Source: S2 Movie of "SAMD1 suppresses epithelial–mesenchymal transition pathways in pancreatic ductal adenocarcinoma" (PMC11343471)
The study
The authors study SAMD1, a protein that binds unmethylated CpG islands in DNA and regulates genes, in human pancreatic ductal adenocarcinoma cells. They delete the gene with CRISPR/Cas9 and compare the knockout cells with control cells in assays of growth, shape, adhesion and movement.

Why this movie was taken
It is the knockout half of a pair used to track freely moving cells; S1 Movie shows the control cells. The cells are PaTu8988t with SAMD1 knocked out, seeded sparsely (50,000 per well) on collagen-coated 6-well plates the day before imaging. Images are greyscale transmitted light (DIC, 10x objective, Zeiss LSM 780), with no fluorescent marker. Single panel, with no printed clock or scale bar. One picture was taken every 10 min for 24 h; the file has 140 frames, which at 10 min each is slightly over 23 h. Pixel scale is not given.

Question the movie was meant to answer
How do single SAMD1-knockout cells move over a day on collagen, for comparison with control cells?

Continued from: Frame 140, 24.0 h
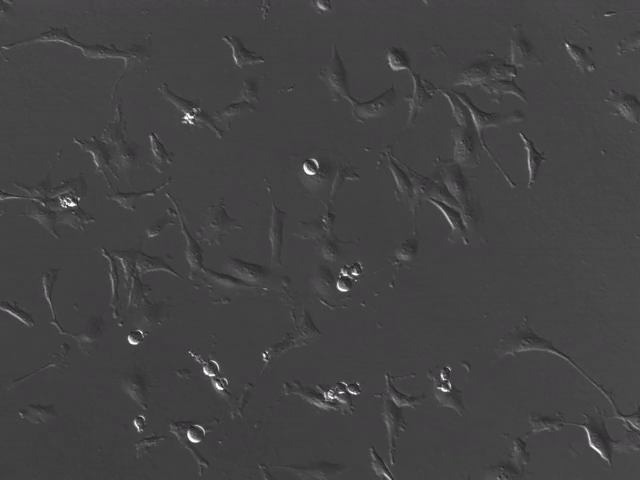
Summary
PaTu8988t cells move on collagen by coupling protrusion, adhesion and contraction, and SAMD1 loss can act on this only indirectly, through gene expression. Early on (0-2 h), spread cells mostly reworked their margins, with little travel. From about 3 h, some covered roughly a body length, often in bursts: a front or long process extended, the body followed, and the rear released late and abruptly, probably under myosin tension. Contacts formed and broke throughout; one stretched bridge held from about 9.8 h until 14.3-14.5 h, and several central cells lay side by side at 16.9 h.

Division repeatedly interrupted migration. Cells withdrew their processes, rounded, cleaved and re-spread, with clear examples at 1.0, 2.6, 7.1, 7.9, 10.2, 11.9, 12.6, 17.1 and 21.4 h and a wave of at least nine between 14.0 and 15.7 h. Daughters often regained adhesion unequally. Rounding was not always mitotic: the lone right-hand cell contracted at 4.5 h, re-spread by 5.5 h and divided only by 7.9 h. By 24.0 h the field was more crowded, with cells spindle-shaped, multipolar, linked or round.

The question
Single knockout cells move intermittently, with frequent changes of shape and axis. Some stay nearly in place for hours, while others advance a body length or more: the lone right-hand cell by 3.5 h, the flat central cell by 12.3 h, and the small compact cell at far right, which loops back near its starting point by 14.8 h and then moves on. Long processes sometimes lead and sometimes lag; the large right-hand spindle still has an extended process and a nearly stationary body at 24.0 h. The movie answers the question partly. It shows the style of movement clearly, but speed and persistence need tracking and a pixel scale, and crowding, division and the blebbed debris that drifts onto a left-hand cell at about 3 h complicate tracks. In the control film cells also crawl and divide, but their footprint changes less: overlap with itself is about 0.71 after 1 h and 0.51 after 4 h, against 0.59 and 0.33 here. The knockout field is therefore more dynamic, but this mixes travel, reshaping and division and compares one field of each, so it cannot establish an effect of SAMD1 loss.

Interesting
Sister cells often re-adhere unequally: one flattens within about an hour while the other stays round, apparently for about three hours at right-centre and nearly five at upper left (15.0 to 19.9 h). Unequal inheritance of adhesions or retraction fibres could explain this, as could local crowding. I am fairly sure of the pattern, not the cause. Paxillin and membrane reporters, with sisters followed in control cells, would test it.

Time spent round varies widely, from about half an hour to about three and a half hours in a cell whose outcome was unclear at 24.0 h. This could mean spindle-checkpoint delay or poor adhesion. One upper-right cell, round for two hours, furrowed at 11.4 h but was a single spread body by 12.8 h, so cytokinesis may have failed. Confidence is moderate, because chromosomes are unseen. A histone H2B reporter with brief checkpoint inhibition would separate delay from poor adhesion.

Long tails and intercellular bridges persist, then fail within about 10-20 minutes, often followed by a new axis. Tension may hold polarity until release. The sequence is clear in several cells, but causality is a guess. Laser-cutting bridges, traction-force imaging and mild myosin inhibition would test it.

